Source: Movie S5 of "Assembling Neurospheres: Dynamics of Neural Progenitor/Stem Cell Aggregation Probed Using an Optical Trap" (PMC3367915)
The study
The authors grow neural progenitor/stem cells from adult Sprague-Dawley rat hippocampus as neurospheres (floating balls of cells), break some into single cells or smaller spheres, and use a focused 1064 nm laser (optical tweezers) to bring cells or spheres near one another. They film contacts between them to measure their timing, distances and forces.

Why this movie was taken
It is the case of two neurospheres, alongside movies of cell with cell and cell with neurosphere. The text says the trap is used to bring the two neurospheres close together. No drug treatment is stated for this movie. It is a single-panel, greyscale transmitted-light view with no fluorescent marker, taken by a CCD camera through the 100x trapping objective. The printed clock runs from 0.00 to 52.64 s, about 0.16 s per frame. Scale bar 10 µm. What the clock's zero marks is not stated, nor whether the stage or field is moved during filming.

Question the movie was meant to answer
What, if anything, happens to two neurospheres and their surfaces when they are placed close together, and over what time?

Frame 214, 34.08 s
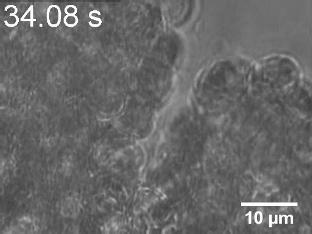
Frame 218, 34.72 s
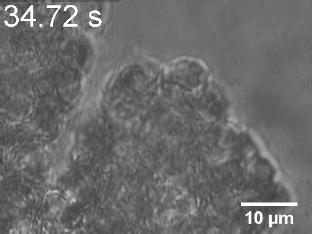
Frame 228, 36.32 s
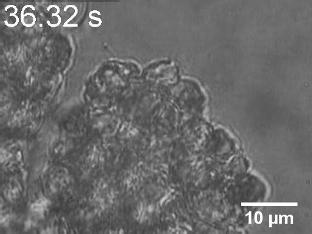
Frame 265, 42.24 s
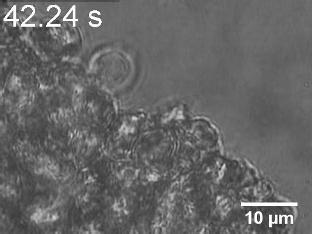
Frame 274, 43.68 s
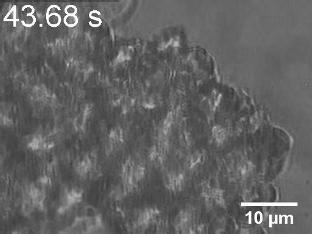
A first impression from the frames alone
The larger sphere reverses its slow roll and swings shut like a hinge, closing the channel. Frames: for tens of seconds the larger sphere creeps and turns slowly onto the lower contact while a 4-5 µm channel stays open above. From about 35.5 s it turns the other way, by about 9° in about 3 s. The upper surfaces come together by about 5 µm while the lower contact closes by only about 1 µm. Knowledge: this is faster than typical cell crawling or spreading. Inference: a lower contact that holds could act as a pivot, with torque from the displaced trap, flow, settling or fast adhesive zippering. The swing starts just after refocusing through the objective that also forms the trap, so a physical cause is as likely as a cellular one. It is the only large rearrangement between the spheres after first contact.

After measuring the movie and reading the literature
Two brain-cell balls swing shut like a hinge
In one film, two balls of rat brain progenitor cells that had touched at one lower spot for half a minute swung towards each other about that spot and closed the gap above it in roughly four seconds, moving as two stiff bodies; what drove the swing is unknown.

One event in one pair of neurospheres was examined, and its cause is untested: trap, focus, stage and flow are not logged, and no other opened movie (0 of 4) holds two spheres.

Two neurospheres touch at one lower spot, leaving a channel above. The first reader saw this channel swing shut at about 35-39 s. That is real. Patch tracking shows two stiff objects turning in opposite senses. Between frames 232 and 252 the dome-bearing sphere turns 6.6 degrees counter-clockwise and its neighbour 3.2 degrees clockwise. The net relative pivot lies about 2 µm from the refractile contact, or 4-5 µm in shorter windows. Upper landmarks move about 4.4 µm relative to each other, while the lower pair stays 0.3-0.6 µm apart. Including the start, the relative swing is roughly 12-13 degrees. It slows as the surfaces meet, and no reopening is seen afterwards. The earlier slow roll the other way is also real.

Two details change. Both spheres swing, not one. And the right sphere's sense has already flipped, very slightly, at frames 218-221, after a stage pan and before the focus jump at 222-223. That early part is under 1% of the swing, so refocusing may still have driven the rest. Closure is not mainly a focus effect, because interiors move rigidly with persistent texture at 232-247; focus may exaggerate it at 222-232.

I favour a handling torque about a holding contact (0.6). The pan probably put the trap on a new spot (inferred), both spheres drift during the swing, and by my estimate about 1 pN is enough. Against it, the trap point lay on the same sphere earlier without this turn, another pan gave almost none, and the paper says the trap cannot move a neurosphere. Cell-made zippering (0.2) is open: a thread lies near the gap, but pulling in the paper's own cell pair is far slower.

The source paper shows the channel open and shut in Fig. 10C-D and calls it complete fusion. It gives no hinge, reversal or speed in the passages read. What is left as new is the manner of closing, and a caution: here "fusion" at 40 s looks like rigid docking, while spheroids of other cell types join over hours. Searches of open abstracts found no such hinge.

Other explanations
1. Cell-made closure (adhesive zippering or filopodia pulling). FOR: a thread with a blob lies near the right dome by the closing gap at frames 223-240; the paper says filopodia appear to mediate adhesion; the needed force is small (own estimate); the gap stays shut. AGAINST: rotation is fastest while the mid-gap is still about 2.7 µm; the thread is not shown to span the gap or pull; pulling between two single cells in the paper's Fig. 11 takes about 100 s for about 4.5 µm; onset follows handling. UNTESTED: no inhibitor or chelator on sphere pairs. Likelihood 0.2.

2. Optical-section artefact. FOR: focus changes at 222-223 and about 226-232; no z-stack. AGAINST: at 232-247 textures persist (most matches 0.8-0.97, weaker ones near the field edge) while interiors move rigidly in opposite rotations. May contribute to apparent closure at 222-232. Likelihood as main cause 0.05.

3. Spheres pass over each other in depth. FOR: no z-stack; the tracked facing points slip past each other sideways. AGAINST: motion slows on apparent contact. Cannot be tested here. Likelihood about 0.1; it would change "closed", not the rotation.

4. Tissue fusion. AGAINST: interiors stay rigid (residual about 0.3 px), and published spheroid pairs of other cell types join at about 4-11 µm per HOUR. Likelihood below 0.05.

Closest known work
Nearest: PMC3367915, the source (opened). Same: this very closure, shown before and after in Fig. 10C-D and called fusion; two single cells drawn together in Fig. 11. Left as new: only the manner of closing, namely two rigid bodies counter-rotating about a point near the first contact, after a reversal, at about 3 deg/s.

PMC7387529 (spheroid fusion beyond liquid drops, opened as passages). Same: two touching spheroids joining. Differs: hours, neck growth, other cell types; no hinge rotation in the passages read.

PMC10419262 (drifting and fusion of spheroids, opened as passages). Same: spheroids drift together and fuse. Differs: 10-48 h; no hinge swing in the passages read.

PMC12196108 (minimum adhesion time by optical tweezers, opened): no match for neurosphere or rotation.

Abstract only: PMC7008250 (zippering from an anchored first contact in mouse neural tube; driven by cell shape, in embryos) and PMC13248798 ("cellular snowballing"; not compared further). Hour-scale neurosphere fusion is known here only through the source's own account.

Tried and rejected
Whole-frame phase correlation mixes both spheres and was used only for pan and focus timing. Unseeded two-cluster fits failed to separate the spheres at 226-233, so the left sphere's rotation there is not reported. Frame pairs 221-223, across the refocus, gave few inliers and implausible angles of the opposite sign and were discarded. A coarse whole-pixel comparison of frame 211 with 218 and 220 gave +0.04 and -0.015 deg (SE 0.025), too coarse to test the early reversal. "Refocusing is ruled out as trigger" was withdrawn: only under 1% of the swing precedes it. S1, S2 and S6 were not opened because their legends describe single cells.

